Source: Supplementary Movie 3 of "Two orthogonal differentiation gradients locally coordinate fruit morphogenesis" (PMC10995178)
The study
The authors image the developing Arabidopsis thaliana gynoecium (female flower organ) live at cellular resolution, and use mutants and chemical treatment to ask how growth and differentiation are coordinated along its axes.

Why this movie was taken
It belongs to the wild-type description. Buds were dissected to expose the gynoecium and one side imaged by confocal microscopy every 24 h. Surface cells were segmented and tracked in MorphoGraphX; what is shown is a computed heat map, not raw fluorescence. Left: growth along the longitudinal (base-to-tip) axis; right: the same organ, growth along the mediolateral (across) axis. Colour: percentage increase in length, 0 (blue) to 60 (dark red). The paper names the style (top, below the stigma) and two valves joined by the replum (central strip). Printed clock 14.4 to 264.0 h; frames between daily images are probably interpolated (not stated). Scale bar 200 µm; magnification changes, so use the bar.

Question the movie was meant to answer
How is growth along each axis distributed across the gynoecium, and does this change over time?

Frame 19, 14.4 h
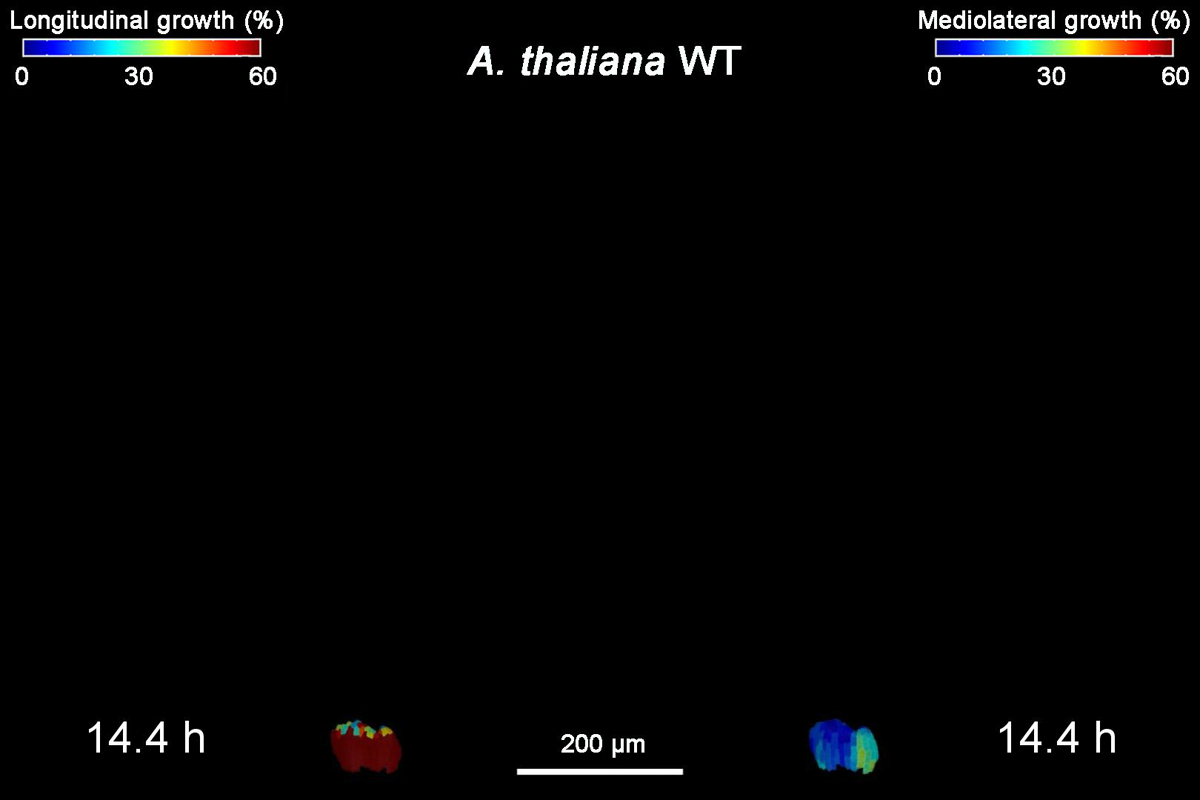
The Arabidopsis gynoecium forms from two carpels fused as a tube; its wall will become two valves joined by the replum, with a style and stigma on top. As in other plant organs, its cells cannot migrate. Shape therefore comes from how much each cell expands and in which direction, as turgor stretches walls that yield unequally, typically least along their aligned cellulose; division mainly partitions that expansion. The movie tracks the same surface cells and splits their growth into base-to-tip and across components, asking whether regions differ and whether the pattern shifts as tissues differentiate.

At 14.4 h the organ is a young primordium, roughly 80 µm wide and slightly shorter than that, and its growth is already strongly anisotropic. Nearly all of its visible wall is elongating at or near the top of the scale, about 60% or more (presumably per 24 h), whereas most of the same cells widen by only about 5–15%. The primordium is thus rising into a tube more than it is broadening. Cells along the apical rim elongate less, perhaps an early sign of distinct distal identity, though edge cells are also harder to measure. One flank widens more, near 20–35%, possibly lateral valve tissue or an effect of the curved edge. Valves, replum and style cannot yet be distinguished.

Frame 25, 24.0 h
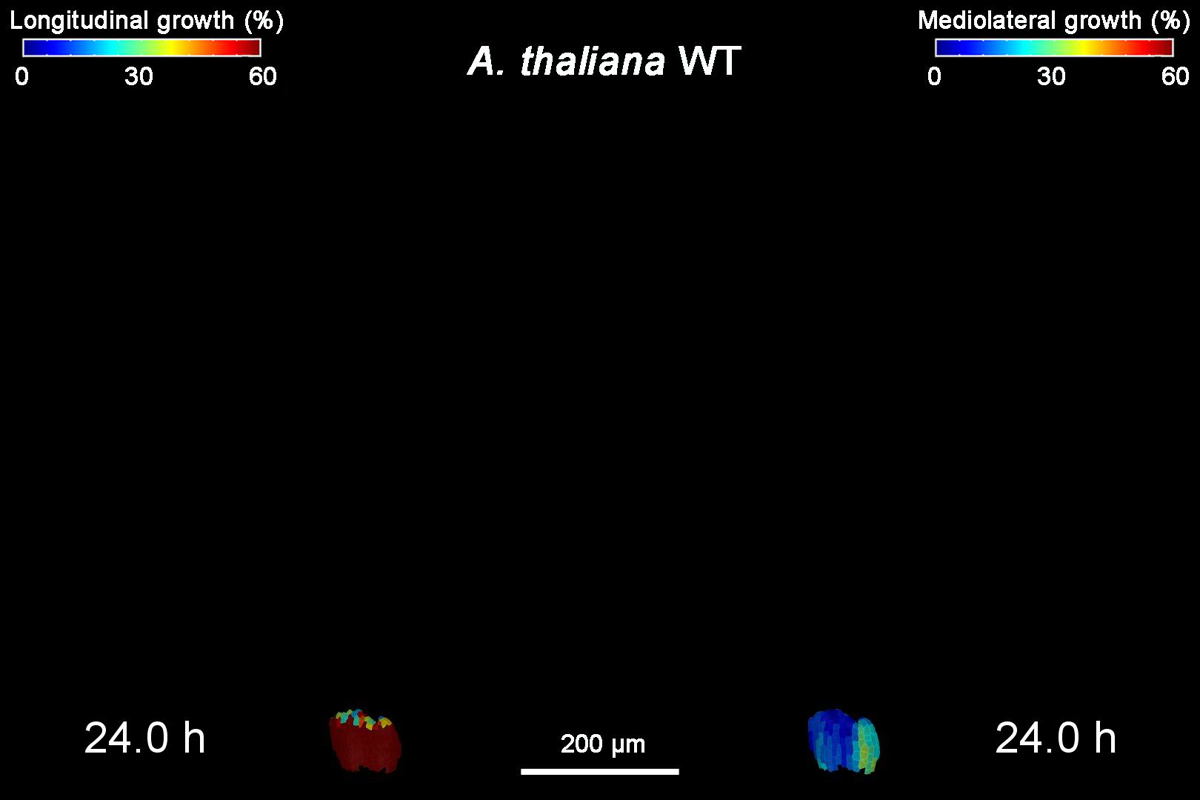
The young gynoecium keeps building its tube mainly by lengthening the cells of its wall. Measured against the scale bar, it has grown from about 67 to 83 µm tall in 9.6 h, roughly a quarter, while its width has risen only about 5%, to some 90 µm. Those rates roughly fit the mapped values of 60% or more along the axis and 5–15% across it if they are per 24 h, which supports that reading. The organ is now nearly as tall as it is wide.

The regional pattern has not changed: cells below the rim elongate strongly, rim cells elongate less, and one flank still widens most. This stability is not evidence of constant growth, because the map probably holds one daily measurement while the shape is interpolated. Lengthwise extension spread through most of the wall probably reflects walls reinforced around the circumference, but cellulose and microtubules are not shown here.

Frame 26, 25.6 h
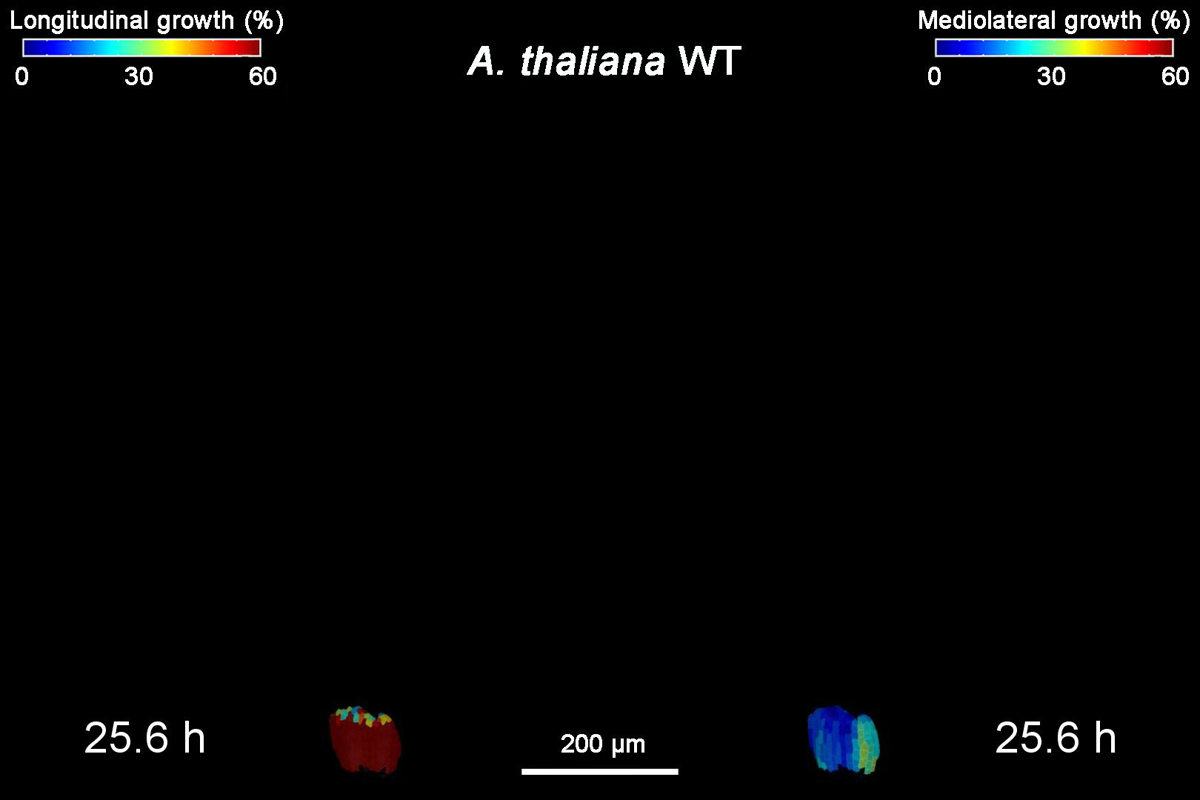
The gynoecium continues the same lengthwise growth, with no visible change in regional pattern over these 1.6 h. It is now roughly 85–88 µm tall and still about 90 µm wide. A few micrometres is about what 60% or more per day would add in this time, but it is also close to the measuring error, so this is no sign of acceleration.

The two components remain organised differently. Elongation varies mainly from tip to base, with slower cells confined to the rim, whereas widening varies mainly across the organ: the faster-widening flank forms a strip running most of its height, beside tissue that barely widens. This would fit early differences between medial and lateral domains, which in Arabidopsis give rise to replum and valves respectively, but only one flank shows it clearly, so curvature or viewing angle remains an alternative.

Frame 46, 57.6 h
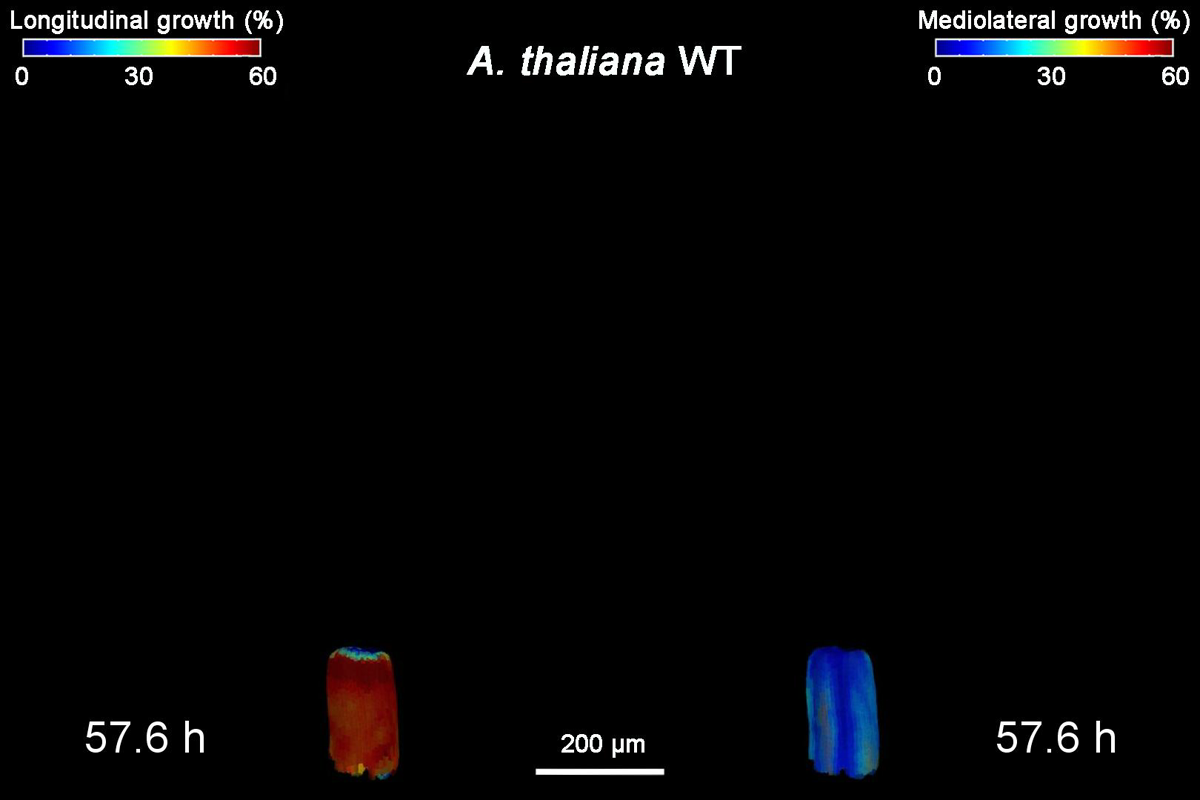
The gynoecium has become a tall tube almost entirely by lengthening its wall: against the scale bar it has gone from about 86 to 205 µm tall in 32 h, while its width has risen only from about 90 to 110 µm. Doubling in roughly a day exceeds the 60% ceiling of the map, so the early saturated values probably understate elongation. Proportional lengthening then eases unevenly: most of the wall body now maps slightly below the maximum, around 50–60%, while a band just under the rim stays saturated. Rim cells have become a sharply separate domain elongating at about 0–25%. The rim is perhaps future stigma and the fast band below it may include the future style, though edge measurement still counts for the rim.

Widening has become lower and more symmetrical. The flank that widened most dropped first, and now a medial strip at roughly 5% runs base to tip between lateral tissues at about 10–20%. This two-sided pattern strengthens the medial–lateral reading (presumptive replum between presumptive valves) and makes a viewing-angle artefact less likely, although no identity marker is shown.

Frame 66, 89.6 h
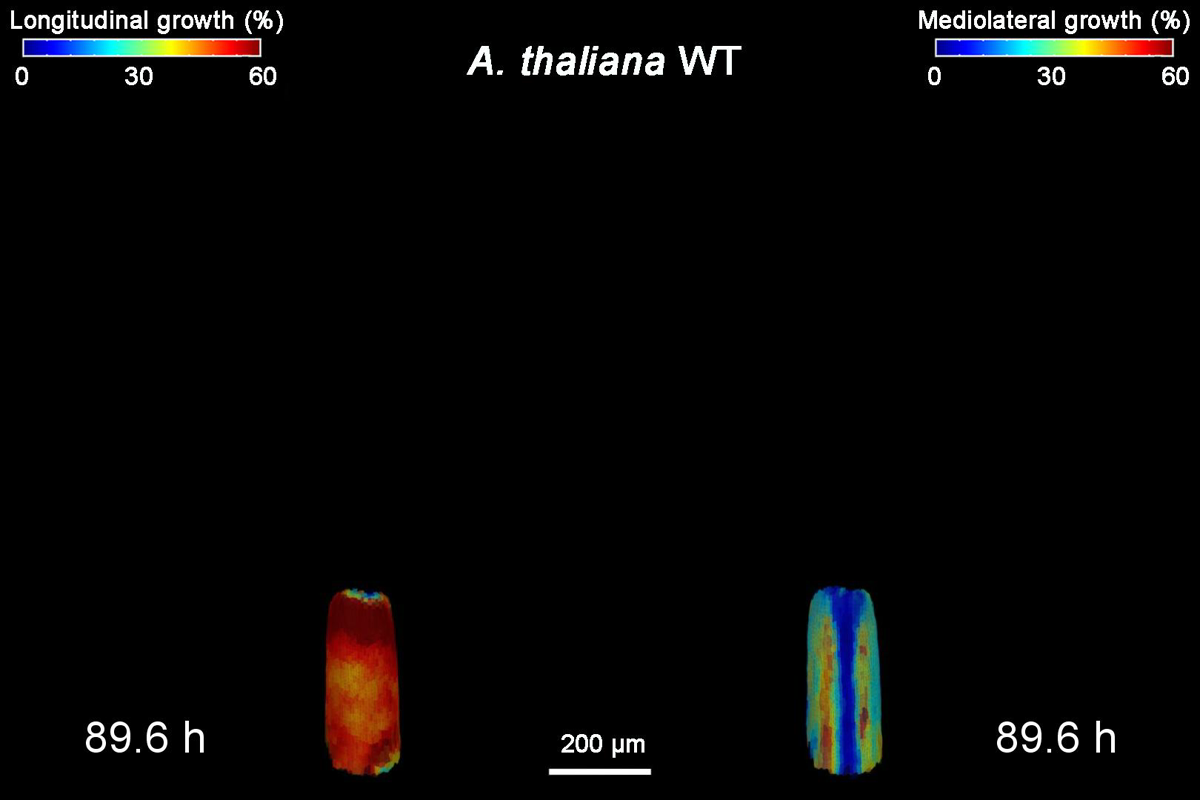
The presumptive valves have begun to widen strongly while the presumptive replum has not, so the organ now broadens as well as lengthens. Widening rises first in the lower half of the two lateral territories, then spreads toward the tip. It now reaches about 35–50% in bands flanking the medial strip and 20–30% farther out, while the strip stays near 0–5%. Against the scale bar, the gynoecium has grown from about 205 to 370 µm tall and from 110 to 145 µm wide, roughly 55% and 24% per day, which again supports daily rates.

The strip does not stand out in the lengthwise map: its cells elongate with their attached neighbours, so the difference lies in growth direction, not a general arrest. Probably valve walls have become less restrained around the circumference while replum walls remain so, but no wall or identity marker is shown.

Elongation remains regional, staying near 60% or more just below the slow rim while the middle of the wall has eased a little further, to about 45–50%.

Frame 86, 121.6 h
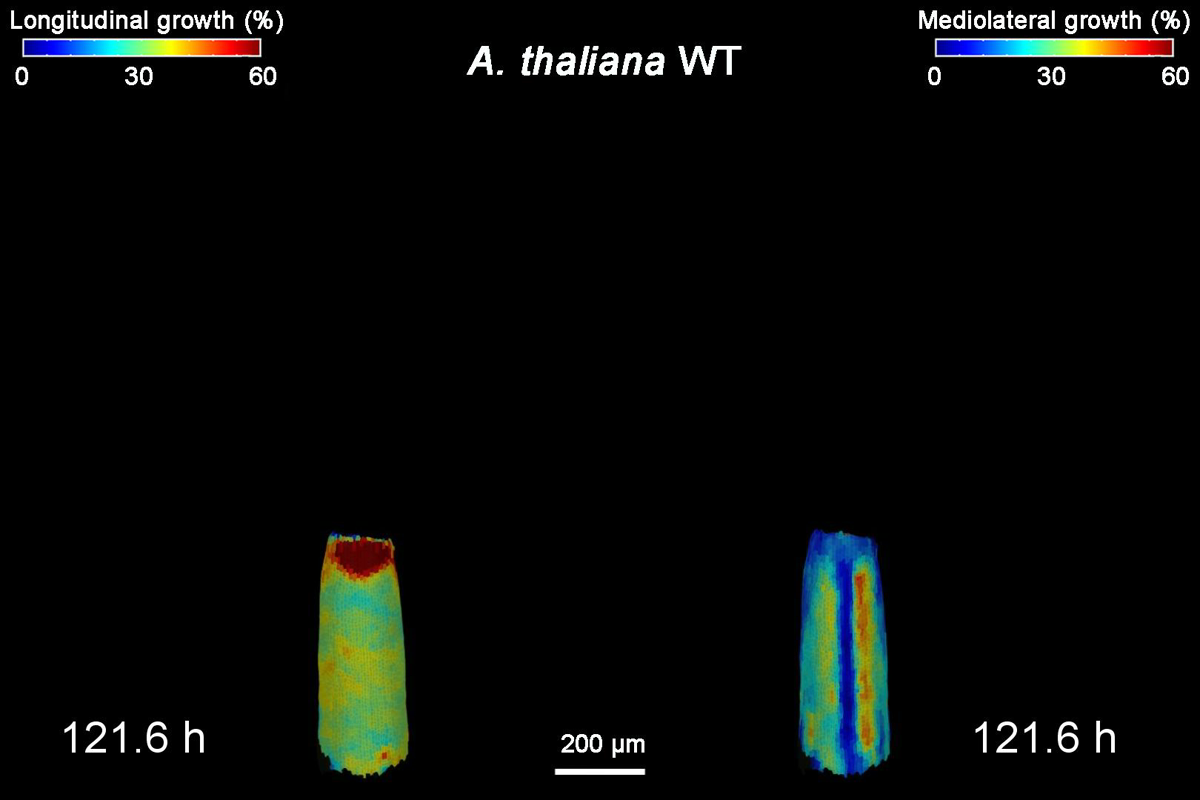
The gynoecium is separating a probable style from the ovary below, because fast elongation now persists only near the tip. A round-bottomed medial domain just under the rim stays at 60% or more, while the wall below drops to about 25–40%, slowest directly beneath that domain. So the valves and replum slow together lengthwise and the tip does not. The blended maps cannot time this switch precisely.

The same distal tissue widens by only about 5–15%, against 20–35% in the valves (up to about 50% beside the replum strip, which stays near 0–5%). The organ therefore tapers: it is now about 550 µm long and 200 µm wide low down, but only about 145 µm near the tip. Valve cells now grow at similar rates along both axes, about 32% each on average, while the organ as a whole still gains roughly 34% per day in length and 26% in width.

The style is probably this fast-elongating domain, with the slow rim above it perhaps stigma. In other work, SPATULA and INDEHISCENT help distribute auxin in a ring at the apex, which the radially symmetric style requires (PMC5868994); neither is shown here.

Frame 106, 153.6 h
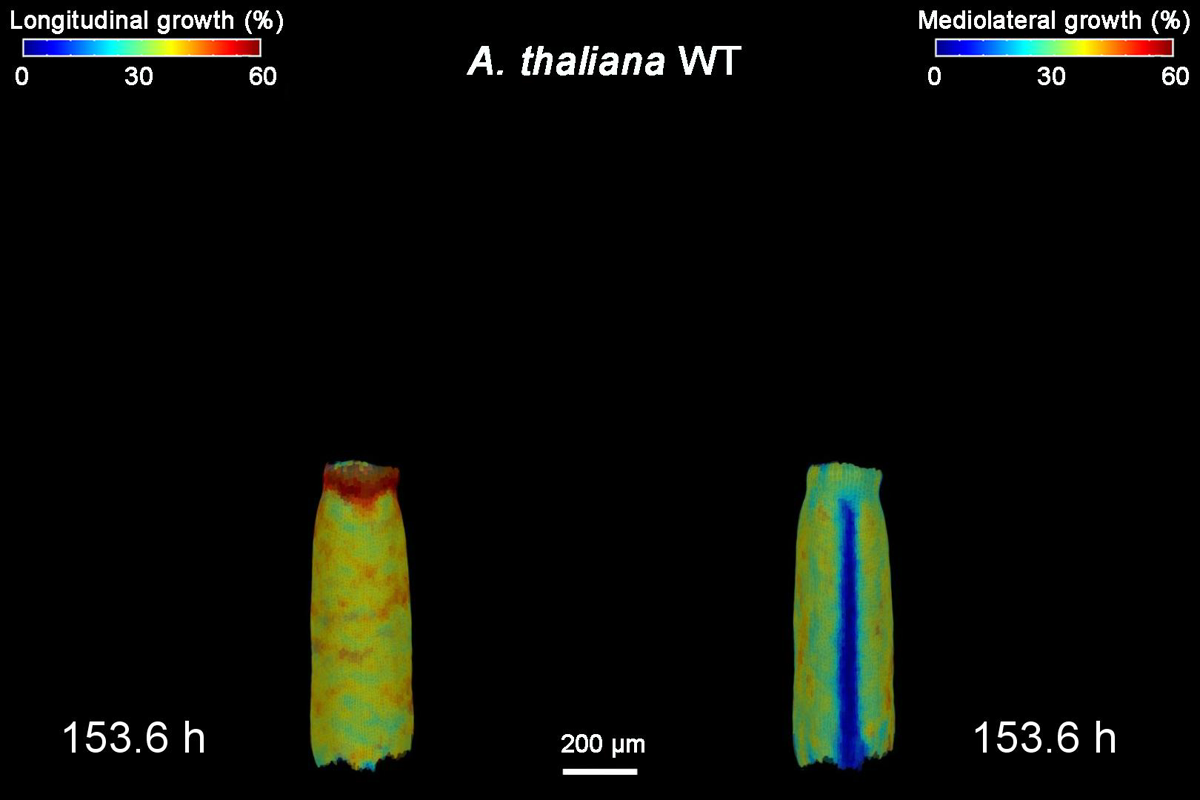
The style is becoming a distinct collar above the ovary, and it now widens as well as lengthens. Its cells went from about 5–15% to 25–35% widening per day, including those directly above the replum, so the medial restraint on widening ends at the ovary. Their elongation stays near or above 60% along the lower style but is starting to ease toward the rim, though that fading may partly be blending between daily maps.

Below, valve growth has evened out: the peaks beside the replum disappeared as the outer flanks caught up, leaving about 30–40% widening and 35–45% elongation almost throughout. The replum shares this elongation but still barely widens, so the valves account for most of the ovary's added girth. The organ is now about 820 µm long and 275 µm wide, roughly 37% and 27% growth per day.

Valve cell walls are probably now yielding almost equally in both directions, whereas replum walls remain restrained crosswise.

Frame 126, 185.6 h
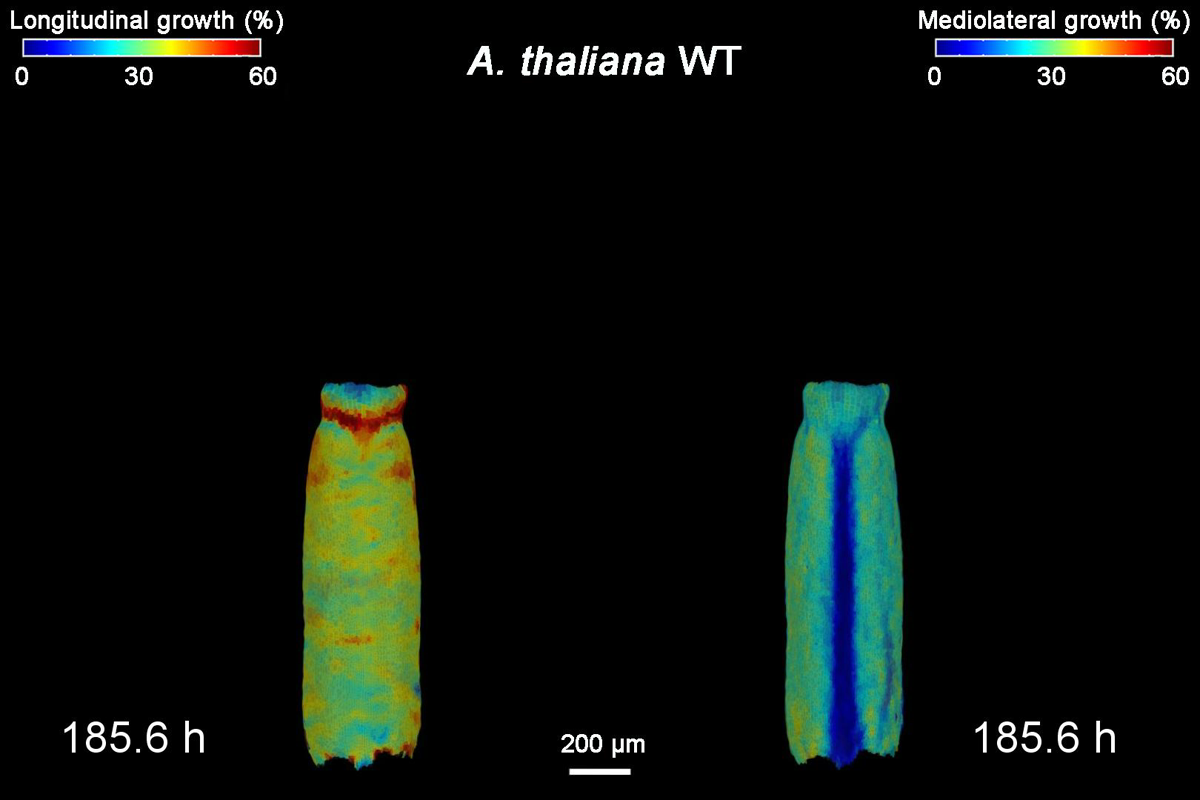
The style is ending its lengthwise growth from the tip downward. Elongation in its upper cells has fallen from about 50–60% to 10–30%, lowest near the middle of the rim, leaving a narrow band at 60% or more where the style meets the ovary and dips toward the replum. The retreat is already present when the 168 h map is fully shown and has deepened since, so the easing noted earlier was real and not just blending. Distal cells are probably differentiating first, their walls becoming less extensible along the axis. The style still widens by about 20–30%, so this is not a general arrest.

The valves keep elongating at about 30–40%, but their widening has eased from 30–40% to roughly 20–30%, shifting growth back toward length. The organ is now about 1,290 µm long and 395 µm wide. The replum still barely widens, yet the slow-widening strip has broadened from about 43 to 77 µm, far more than its own cells could supply. Cells along the valve edges have therefore probably stopped widening too. A slow-widening streak from the replum top toward one shoulder might mark the valve–style boundary, but its one-sidedness makes a measurement artefact possible.

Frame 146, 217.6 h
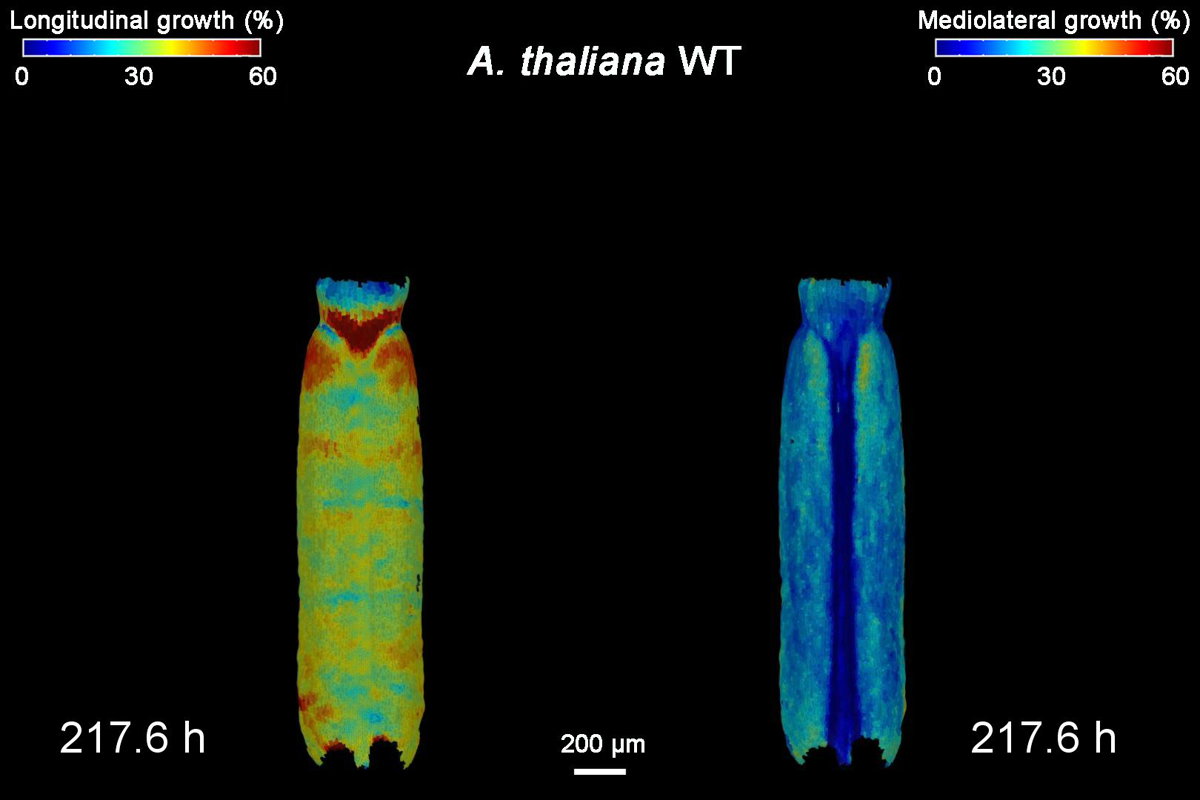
The gynoecium is shifting back toward lengthwise growth because its valves and style are widening less, while elongation in most of the ovary has not risen. Valve widening has fallen from about 20–30% to mostly 12–22%, while valve and replum elongation holds near 30–40%. The organ is now about 1,890 µm long and 485 µm wide, roughly 33% and 17% growth per day. Valve walls are probably regaining circumferential restraint, which would favour a long, narrow fruit.

At the ovary top, the slow-widening replum strip, now about 100 µm across, forks along both shoulders, and thin slow-elongating patches lie there too. This two-sided pattern supports a valve–style boundary over an artefact. Valve tips just below have sped up lengthwise, from about 35% to 40–50%, and locally still widen by 30–40%, so the neck sharpens.

The style's fast-elongating zone has deepened into a wedge above the replum, while its upper cells stay slow. That wedge now widens only about 10–15%, so medial restraint no longer ends at the ovary, as it did at 153.6 h.

